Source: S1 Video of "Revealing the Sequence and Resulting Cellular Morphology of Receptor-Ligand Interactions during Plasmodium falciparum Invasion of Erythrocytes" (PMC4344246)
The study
The authors film live blood-stage Plasmodium falciparum with human erythrocytes (red blood cells), block individual parasite-host interactions in other movies, and compare how merozoites (the stage that infects erythrocytes) and erythrocytes behave.

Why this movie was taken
It is an untreated example of strain 3D7, one of four parasite lines compared before any blocking. Late schizonts (the stage that ruptures to release merozoites) were watched until they looked ready to rupture, then filmed at 37°C with erythrocytes settled in a monolayer. Single brightfield panel, greyscale; no fluorescent marker. Caption rate 4 frames per second; the printed clock runs from -10 to 180 s (its zero is not defined in the text, and many file frames are repeats). Coloured arrows and short text labels were added by the authors to mark individual merozoites and events. No scale is given.

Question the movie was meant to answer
After merozoites are released, how do they interact with nearby erythrocytes, does the shape of either cell change, and when?

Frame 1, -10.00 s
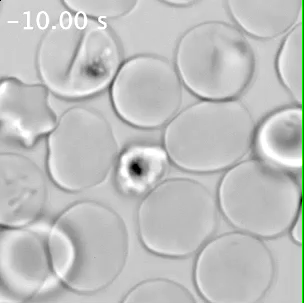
The compact, lobed cell at the centre is a late schizont close to releasing its merozoites. Its dark core is haemozoin, the crystal the parasite makes from the haem of digested haemoglobin, and the bright, knobbly material around it is probably packed merozoites, although I cannot count them. No free merozoites are visible, so rupture has not yet happened.

In known P. falciparum biology, proteases break down the vacuole and host membranes at egress, and merozoites scatter within a second or so. Each must then invade quickly: it attaches, deforms the erythrocyte, turns its apical end to the membrane, commits through PfRh5 binding basigin and then the AMA1-RON2 junction, and drives itself in with its actomyosin motor. The erythrocyte often crenates (becomes spiky) afterwards. This untreated 3D7 movie sets the normal order and timing against which blocked interactions can be judged.

The potential hosts are at rest: the erythrocytes touching or beside the schizont have smooth, rounded outlines, and the close-up shows no indentation. One erythrocyte at the edge of the field is already spiky, so crenation alone will not prove invasion; it must follow merozoite contact. Another cell, containing a dark granular patch, probably carries a less mature parasite.

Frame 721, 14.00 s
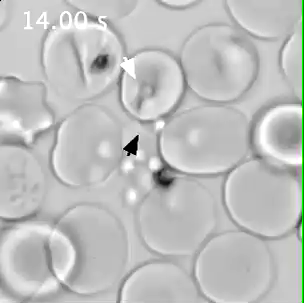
The schizont has ruptured: its knobbly mass breaks up between -0.5 and 0.5 s into separate bright merozoites, confirming the earlier guess, and the haemozoin stays behind as one dark clump. Clock zero therefore probably marks egress. Release is abrupt, but the merozoites travel only about an erythrocyte's width, so the surrounding cells are contacted within seconds.

Contact does not always have the same effect. By 6 s merozoites lie on or against several erythrocytes. The oval neighbour puckers locally at its edge at about 6 s and is smooth again by 8 s; the erythrocyte on the opposite side carries merozoites with little distortion. The small erythrocyte beside the rupture site has merozoites at its margin by 10 s. From about 11.5 s, when the authors print "Def S" (probably "deformation start"), it is drawn in and creased around the white-arrowed merozoite, while a second, black-arrowed one labelled "Con" (probably "contact") sits at its lower margin. Such strong deformation fits early engagement by EBA and PfRh ligands, with the parasite's actomyosin motor pulling on the membrane, as blocking studies suggest. No entry is visible yet, and this folding is not crenation.

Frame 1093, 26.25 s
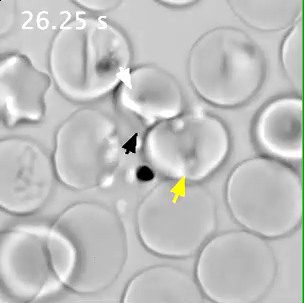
The first invasion is under way while a second merozoite bends the same host. The small erythrocyte's crease relaxes by 16 s, and the authors print "Inv S" (probably "invasion start") for the white-arrowed merozoite at 17 s as it lies on a smooth surface. It dims from about 20 s and a small dark spot occupies its place by 24 to 26 s, consistent with movement from the surface into the cell, although the host tilts meanwhile. In known biology PfRh5 binding and the AMA1-RON2 junction would commit the parasite here.

From 20 s the host's lower margin indents deeply around the black-arrowed merozoite ("Def 3", probably a deformation grade, at 22.5 s). The membrane is therefore not permanently damaged: it recoils elastically, then bends again.

The oval neighbour, which recovered from its brief pucker at 6 s, puckers again from 17 s, folds by 20 s and is deeply cleft at the yellow-arrowed merozoite when "Def 3" is printed at 25.25 s. In other work, such wrapping is thought to help bring the apex to the membrane. The erythrocyte on the opposite side gathers merozoites at its margin with milder distortion. Neither deformed host has crenated.

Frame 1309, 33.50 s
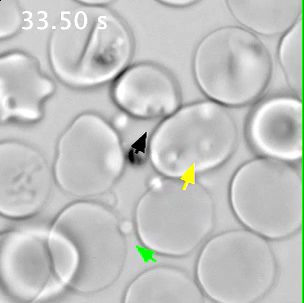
Several merozoites now pass from bending their hosts to entering them. The white-arrowed parasite is probably already inside the small erythrocyte: its dark spot stays visible as that host's deep fold springs back to a smooth disc by about 30 s. The host then stays round until the black-arrowed merozoite is labelled "Inv S" at 32.25 s. The quiet lasts roughly 2 s, and in other work PfRh5-basigin binding and then the AMA1-RON2 junction occupy this stage. It ends at 33 s, when the lower margin flattens and becomes scalloped, with several small notches; more than one merozoite lies there, so not every notch need be an entry site.

The oval neighbour's deep cleft relaxes by about 27 s. Other merozoites pucker one end of it from 30 to 32 s, but the yellow-arrowed site stays largely undeformed and is labelled "Inv S" at 33 s. One host can thus carry a quiet, committing parasite and others still pulling.

The green-arrowed merozoite follows a milder course on another erythrocyte: "Con" at 27.25 s, a local dent from 29.25 s ("Def S") that is graded "Def 2" at 31.5 s, then a smooth margin by 33 s. No contacted host has crenated.

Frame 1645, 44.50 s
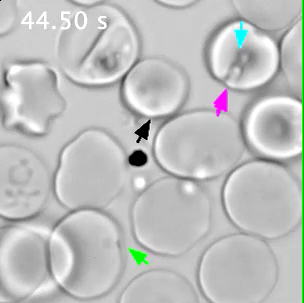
Entry now proceeds in three hosts, each over about 10 s. The yellow-arrowed merozoite changes in place from a bright body to a small ringed, then dark spot between 34 and 42 s, when the authors print "Inv E" (probably "invasion end"), about 9 s after its start. The black-arrowed entry ends at 43 s, about 11 s after its start. Its host is not undisturbed: the lower margin stays flattened and notched until about 35 s, then rounds up as the notches shrink to a narrow slit and seal. The green-arrowed merozoite is labelled "Inv S" at 34 s and becomes a dark notch, then a spot just inside its host's margin. These local changes are consistent with the parasite's motor pulling it through an AMA1-RON2 junction.

Host bending elsewhere comes from other merozoites. Some cleave one end of the oval neighbour from 36 to 39.5 s without disturbing the yellow-arrowed site. A more distant erythrocyte, labelled "Con" at 35.25 s for the cyan-arrowed merozoite, folds strongly at 36 to 37 s ("Def 3"), recovers by 38 s and reaches "Inv S" at 41.5 s. A magenta-arrowed merozoite then arrives and folds it again by 44 s ("Def 3"). No invaded host has crenated.

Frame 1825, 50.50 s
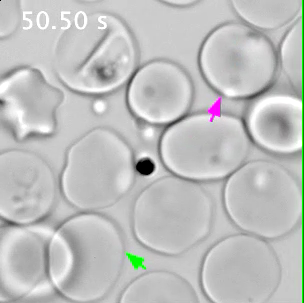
The green-arrowed merozoite probably finishes invading: its notch at the host margin softens into a faint spot, and the authors print "Inv E" at 46.5 s, about 12 s after its start, while the erythrocyte stays round. As with the earlier entries, the motor working through the junction would pull the parasite in without bending the whole cell.

The distant erythrocyte, strongly folded at 44.5 s, springs back to a smooth disc by about 47 s, its spectrin skeleton probably supplying the recoil. The cyan-arrowed merozoite, which had begun invading before this fold, has become a dark spot by 46 to 47 s, consistent with entry. The magenta-arrowed one stays bright at the edge and is labelled "Inv S" at 50 s, about 3 s after the recoil. This host may therefore receive two parasites, although I can follow neither fully.

Small round dark spots are distinct in the small erythrocyte (two) and the oval neighbour (one). They match the white-, black- and yellow-arrowed merozoites in position and are probably internalised parasites. Other merozoites remain free near the haemozoin. No invaded host has crenated, 7.5 to 8.5 s after the first two "Inv E" labels, so crenation is not immediate.

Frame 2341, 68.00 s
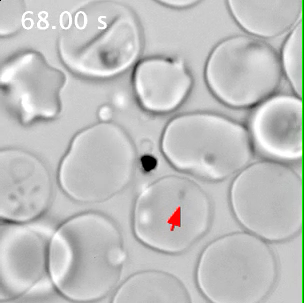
The small erythrocyte, the first host to be invaded, now crenates. It stays smooth through 59 s, turns angular at 60 to 61 s and lumpy by 62 s; the authors print "EC" (probably "echinocytosis") at 64 s, and blunt projections follow. This starts 17 to 19 s after the black-arrowed "Inv E", so it is a delayed host response, unlike the earlier elastic folding. In other work it follows rhoptry release and occurs even when entry is blocked (PMC8206130).

The green-arrowed host also changes, but only locally: from about 61.5 s, 15 s after its "Inv E", a bright hollow forms in the margin where the parasite's dark spot had been. No merozoite is seen arriving, so this may be a very limited form of the same response. The oval neighbour's lower margin buckles near its parasite from 66 s.

The distant host stays nearly smooth as its magenta-arrowed parasite reaches "Inv E" at 61.25 s, 11 s after starting. Two merozoites lie on the erythrocyte below the haemozoin by 53.5 s; it puckers sharply around the red-arrowed one at 56.5 s and is smooth by "Inv S" at 59.25 s. That parasite shrinks to a small dark spot by 68 s, while the other stays bright. The smooth erythrocyte beside the haemozoin is dented by another merozoite at 54 to 55 s but recovers.

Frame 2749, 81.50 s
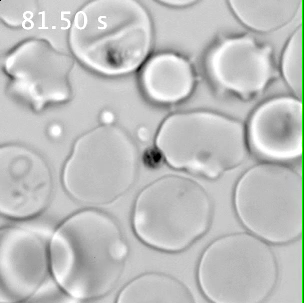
Crenation spreads from host to host, each after its own entry. The oval neighbour is the second: its lower buckle sharpens beside its parasite, where the authors print "EC" at 70.5 s with the yellow arrow. This is 28.5 s after that parasite's "Inv E", and the change stays local.

The distant erythrocyte is third. Nearly round at 72 s, it is angular by 74 to 77 s and spiky by "EC" at 78 s, about 17 s after the magenta-arrowed "Inv E". Its projected area then falls by about a third between 77 and 82 s. The small erythrocyte, meanwhile, replaces blunt projections with fine spicules by 70 to 72 s and is a compact, bright-rimmed near-sphere by 74.5 s, also about a third smaller in outline than before crenation. Such rounding means smaller outlines need not reflect water loss alone. In other work, lipid delivered to the host membrane during rhoptry release is a proposed driver (PMC8206130).

The red-arrowed merozoite is labelled "Inv E" at 68.5 s, about 9 s after its start, and its host stays largely round. The green-arrowed host keeps its single marginal hollow. Most uncontacted erythrocytes remain smooth, so a general change in the medium is unlikely. A few merozoites are still free.

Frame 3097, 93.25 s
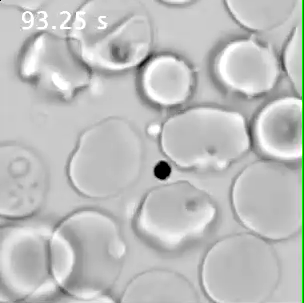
The erythrocyte below the haemozoin, host of the red-arrowed merozoite, becomes the fourth to crenate distinctly. It is nearly round until 85 s, the authors print "EC" at 86 s as its rim thickens and turns angular, and it is lobed by 90 to 93 s. That is about 17.5 s after "Inv E", close to the small and distant hosts (roughly 17 to 21 s from "Inv E" to "EC") but shorter than the oval neighbour's 28.5 s, so the host response is similar in timing rather than fixed. The dark spot inside sharpens, consistent with an internalised parasite, though the cell's changing thickness could alter contrast. The second merozoite probably stayed outside: a bright body lies just beyond the margin.

The distant erythrocyte loses its broad spikes and rounds up with a few fine spicules, following the small erythrocyte's path. The oval neighbour stays lobed below and grows angular elsewhere, so its crenation is spreading more slowly.

Contact can also fail: a merozoite leaves the smooth erythrocyte beside the haemozoin without visibly deforming it.

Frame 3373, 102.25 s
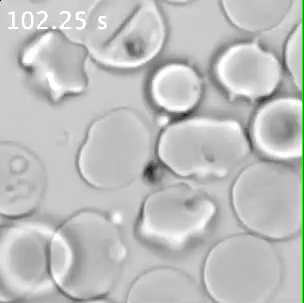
The invaded hosts are now diverging in shape rather than crenating in step. The red-arrowed merozoite's host goes furthest: its blunt lobes sharpen into points by 102 s, and a notch deepens in its margin beside the dark parasite spot from about 97 s. The distant erythrocyte has not completed the rounding I described; it becomes oval and indented, with longer spicules. The small erythrocyte holds its near-spherical form, so that compact state is fairly stable here. The oval neighbour remains buckled below and its corners persist, while its dark spot looks elongated from 97 s, perhaps a parasite changing shape or orientation, though focus could contribute.

Late merozoites still make contact, with weaker effects. One dents the oval neighbour slightly near 94.5 s, then moves into the cleft between it and the small erythrocyte without further distortion. Another leaves the red-arrowed host's side and reaches an overlapping erythrocyte, which stays smooth. These parasites may be losing invasive capacity, or may be poorly oriented. The haemozoin's flicker probably reflects tumbling or focus.

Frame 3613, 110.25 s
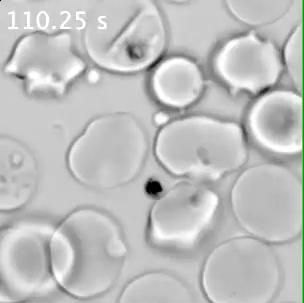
The yellow-arrowed parasite, established inside the oval neighbour, is becoming a ring, the first intracellular stage. Its compact dark spot has lengthened into a paler oval body with a darker end, and the authors print "Ring" at 107.5 s, about 65 s after its "Inv E". The shape persists through 110 s while the host's outline barely changes, so focus alone is a weaker explanation for the elongation. In other work, the new parasite dismantles its invasion machinery and inner membrane complex inside its vacuole, letting it become flexible; those steps are not visible here. Remodelling therefore starts while the host is still crenated.

The other invaded hosts keep changing: the red-arrowed parasite's host loses sharp points and becomes bluntly angular, while the distant erythrocyte rounds up again but keeps its spicules. A late merozoite reaches the smooth erythrocyte beside the haemozoin by 106 to 107 s, then blurs within about 3 s without denting it, more like drifting out of focus than the 9 to 12 s entries seen earlier.

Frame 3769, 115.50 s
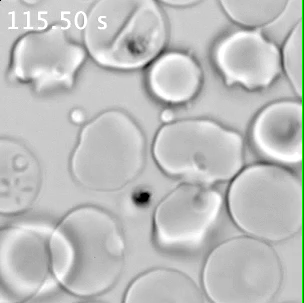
The remaining free merozoites are still meeting erythrocytes but producing no clear invasive response, while the infection already established inside the oval neighbour holds its ring-like form. The earlier suspicion that the blurred merozoite had not entered is strengthened: a bright body emerges at the lower margin of the smooth erythrocyte beside the haemozoin at 111 to 112 s and lies outside by 113 s, probably the same parasite. Another comes into focus near that cell's upper side and touches it by 115.5 s; the adjacent shallow hollow was already present, so contact need not have caused it. The merozoite in the cleft stays bright for the full 5 s, without folding either host. Weakening adhesion or motor activity is plausible, but chance orientation could also explain this, and some motion is probably passive drift.

The yellow-arrowed parasite keeps its pale oval body and darker end, supporting real remodelling. Its host's upper margin dips slightly; the distant erythrocyte's spicules shift and shorten, so crenation is still evolving, with no visible recovery.

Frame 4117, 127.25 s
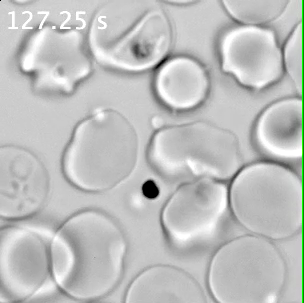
Two more parasites are now called rings by the authors: the green-arrowed one at 123.5 s and the red-arrowed one at 124.25 s, about 77 and 56 s after their "Inv E" labels. The red-arrowed spot looks broader and fainter, which fits a spreading young ring, although its host is also changing shape. The green-arrowed parasite is hard to see beside its host's bright hollow, so I cannot judge its form independently.

That hollow has been present since about 62 s. It now changes from a compact round dent to a longer, shallower notch in the outline from about 118 to 127 s. The host forms no spikes, so its response remains local and much weaker than that of the other invaded cells.

The oval neighbour's lower buckle sharpens into a bright fold from 119 to 121 s and hides its ring-like parasite, so this stretch cannot show further remodelling.

Late merozoites still touch without provoking folding. The one in the cleft stays with the oval neighbour as the gap widens, suggesting weak adhesion. Another reaches the top of the smooth erythrocyte beside the haemozoin by 123 s and shifts along its surface, with no clear entry.

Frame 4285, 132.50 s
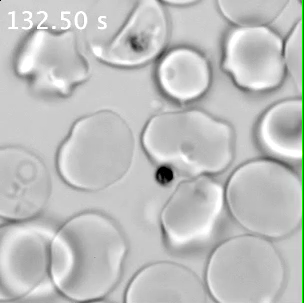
The oval neighbour is still crenating, and its parasite is visible again. The bright lower fold shortens between 130 and 131 s, exposing a rounded spot with a darker edge beside it. This is probably the yellow-arrowed parasite, still inside, now compact rather than elongated. Young rings are flexible, so a change of shape is plausible, but a turn or a focus shift around 130 s could also explain it. The host's outline grows more scalloped away from the fold, so its deformation remains active. The small erythrocyte stays nearly spherical, and its spot is clearer, with a paler centre, perhaps another early ring.

The late merozoite on the smooth erythrocyte beside the haemozoin leaves its margin by 129 s and is lost from view by 130 s; the host neither folds nor crenates, so this contact looks unproductive. The merozoite in the cleft pales, probably by leaving focus, with no sign of entry. The haemozoin clump drifts against the oval neighbour passively. The hollow in the green-arrowed host persists without spikes, leaving its crenation uncertain.

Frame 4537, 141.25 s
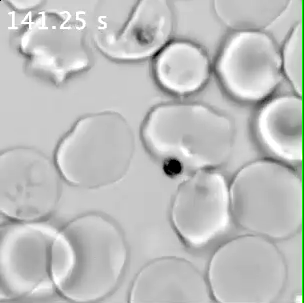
The small erythrocyte now appears to hold two parasites, which fits its earlier white- and black-arrowed entries. One spot keeps its place near the margin, while a second becomes distinct on the upper side at 137 to 138 s, elongates, fades, and is faint on the lower side at 139.5 to 141 s. If these views are one parasite, it is shifting or turning inside its host. Simple rolling of the host fits less well, because the first spot and the fine tether toward the oval neighbour hardly move. A surface hollow or focus change remains possible.

The distant erythrocyte is beginning to recover breadth. Its scalloped edge smooths and its projected area, lowest at about 88 to 92 s, is now roughly a quarter larger than that minimum. A cell merely tightening toward a sphere should not spread like this, so its membrane may be relaxing, though turning could contribute and small projections remain on one side. The red-arrowed parasite's host loses its lower points and becomes barrel-shaped, its spot still in place, but does not broaden clearly. The yellow-arrowed parasite stays compact beside its host's persistent fold, and I see no new invasion.

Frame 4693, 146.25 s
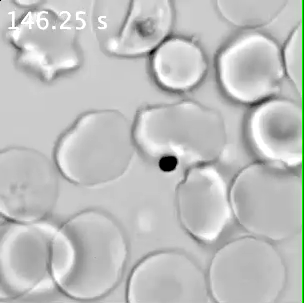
The small erythrocyte is doubly infected: at about 142 s the authors print "Ring" twice, with the black and white arrows pointing to two separate spots inside its outline, both visible together through 145.5 s. This strengthens the two-parasite reading and matches the white-arrowed entry that began at 17 s and the black-arrowed one that ended at 43 s. The black-arrowed parasite looks broader and rounder by 145.5 s, consistent with spreading as a ring, while the white-arrowed one fades by 146 s, probably leaving focus. Their host remains nearly spherical with fine projections, so two entries did not burst it.

Crenation elsewhere has not settled. The red-arrowed parasite's host stops rounding, becoming narrower and more pointed with a fresh notch near the oval neighbour from 144.5 s; the oval neighbour grows more angular. Both hosts' parasites fade as this happens, more likely through tilt or focus than loss. A bright body, probably a late merozoite, appears between these hosts at 146 s, without visible entry.

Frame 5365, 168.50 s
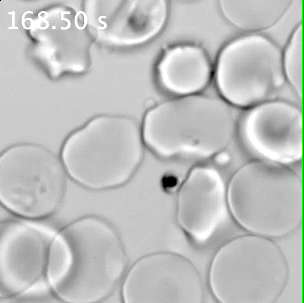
Two infected hosts are easing out of their deepest deformation, while a third loses its only mark. The oval neighbour's lower buckle shallows from about 154 s, leaving a rounder but still faceted outline. Its yellow-arrowed parasite, hidden at 146 s, is visible again from about 152 to 154 s as a small dark spot with a paler patch beside it. This fits a young ring and supports the view that it had faded rather than been lost.

The distant erythrocyte keeps broadening and is mostly smooth, with projections confined to one side, where the authors mark the magenta-arrowed parasite "Ring" at 151 s. Its projected area by 160 to 165 s is close to what it was before crenation, so this looks like partial recovery, though turning may help. The green-arrowed host's hollow flattens from about 146 s to a faint bright patch in a nearly smooth outline. The small erythrocyte, by contrast, stays a near-sphere with fine spicules; one dark spot reappears inside it at 159 to 163 s, then leaves view.

Late merozoites remain unproductive. One touches a smooth erythrocyte at 150 to 154 s and moves on; another lodges between the oval neighbour and the red-arrowed host by 165 s. Neither provokes folding.

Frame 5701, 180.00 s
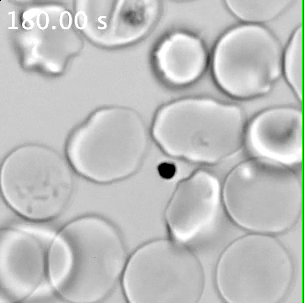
The infected hosts end in different states. The distant erythrocyte has recovered most: it is broad and mostly round, about as large in outline as just before it crenated, with a few projections on one side. The green-arrowed host's outline is nearly smooth at 180 s, its hollow reduced to a trace at most. The small erythrocyte remains a near-sphere with fine projections, and the red-arrowed host stays angular.

The oval neighbour's deep lower buckle has almost flattened by 174 to 176 s, but the cell remains faceted with a lightly scalloped margin. Its membrane is redistributing the deformation rather than regaining a smooth disc. The yellow-arrowed parasite appears as a broader, pale rounded body with a dark spot at 176 s and again at 180 s. That fits a flattened young ring, with the dark spot perhaps its nucleus. It looks smaller at 174 s, so focus or orientation contributes, and this is not measured growth.

The merozoite lodged beside the oval neighbour leaves by 170.5 s and reaches the adjacent smooth erythrocyte by 172.5 s. It stays bright on that cell through 180 s, with no folding or visible entry. Its adhesion may persist while invasive activity has waned, though poor orientation is also possible.

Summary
A mature schizont ruptures and its merozoites infect erythrocytes within arm's reach. Egress occurs between -0.5 and 0.5 s, leaving haemozoin behind, and contact follows by 6 s. Hosts buckle in waves (6 to 58 s) and recoil, probably as parasite ligands and the actomyosin motor pull against an elastic membrane skeleton. After a quiet spell of about 1 to 6 s, seven merozoites in five hosts are marked "Inv S": white (17 s) and black (32.25 s) in the small erythrocyte, yellow (33 s), green (34 s), cyan (41.5 s) and magenta (50 s) in the distant one, and red (59.25 s). The five entries with both labels visible last 9 to 12.5 s. In other work, PfRh5-basigin binding and the AMA1-RON2 junction underlie this commitment.

Crenation comes later, labelled "EC" in the small host at 64 s, the oval neighbour at 70.5 s, the distant host at 78 s and the red-arrowed host at 86 s. The green-arrowed host forms only a local hollow, from about 62 s. Parasites are called rings from 107.5 s (yellow) to 151 s (magenta). At 180 s the small host is a spiky near-sphere and the red-arrowed host angular, but the distant host has largely regained its breadth.

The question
This movie gives a clear sequence. Merozoites first deform their hosts, from a local dent (green, 29 to 32 s) to deep folding (small, oval and distant hosts). The membrane recoils before entry, which changes it mainly at the entry site. Entry need not leave the whole host still: the small host is folded by the black-arrowed merozoite while the white-arrowed one enters (20 to 26 s), and its lower margin is scalloped early in the black-arrowed entry (33 to 35 s). Crenation is labelled about 17 to 21 s after "Inv E" in the small (counting from the black-arrowed entry), distant and red-arrowed hosts and 28.5 s after it in the oval neighbour. Merozoites change too: bright bodies become dark spots, then ring-like forms. "Inv S/E", "EC" and "Ring" are the authors' calls; I saw no "Inv E" for the white or cyan merozoites. One untreated rupture cannot identify the receptors or establish typical timings.

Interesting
1. Invasion need not cause whole-cell crenation. The green-arrowed host only forms a hollow over its parasite, from about 62 s (15 s after "Inv E") to about 150 s, and is nearly smooth at 180 s; the authors give it no visible "EC" label. The matching delay suggests a weak, local form of the same response. Confidence is moderate. Conversely, crenation does not prove entry: in the paper's cytochalasin D movie, hosts with merozoites still outside crenate from about 34 s with little prior folding, as reported elsewhere (PMC8206130). Parasites labelled for rhoptry release in untreated cells could test whether response strength follows the amount discharged.

2. Two hosts probably took two merozoites each but ended differently. The small erythrocyte stayed a near-sphere at about two thirds of its pre-crenation outline (74.5 to 180 s). The distant one also shrank to about two thirds (80 to 92 s), then spread back to nearly its earlier area by 165 s. Parasite number alone therefore does not explain lasting rounding; the smaller cell may have had less spare membrane. Confidence is low, because the cyan-arrowed entry is unproven and turning alters outlines; 3D imaging could measure volume and surface directly.

3. Late merozoites touch or adhere without strongly deforming hosts (94 to 180 s), suggesting that motor activity fades before adhesion. Observation is fairly sure, cause uncertain: orientation or host differences could explain it. Optical tweezers could present merozoites of known age, apex first, to fresh erythrocytes.

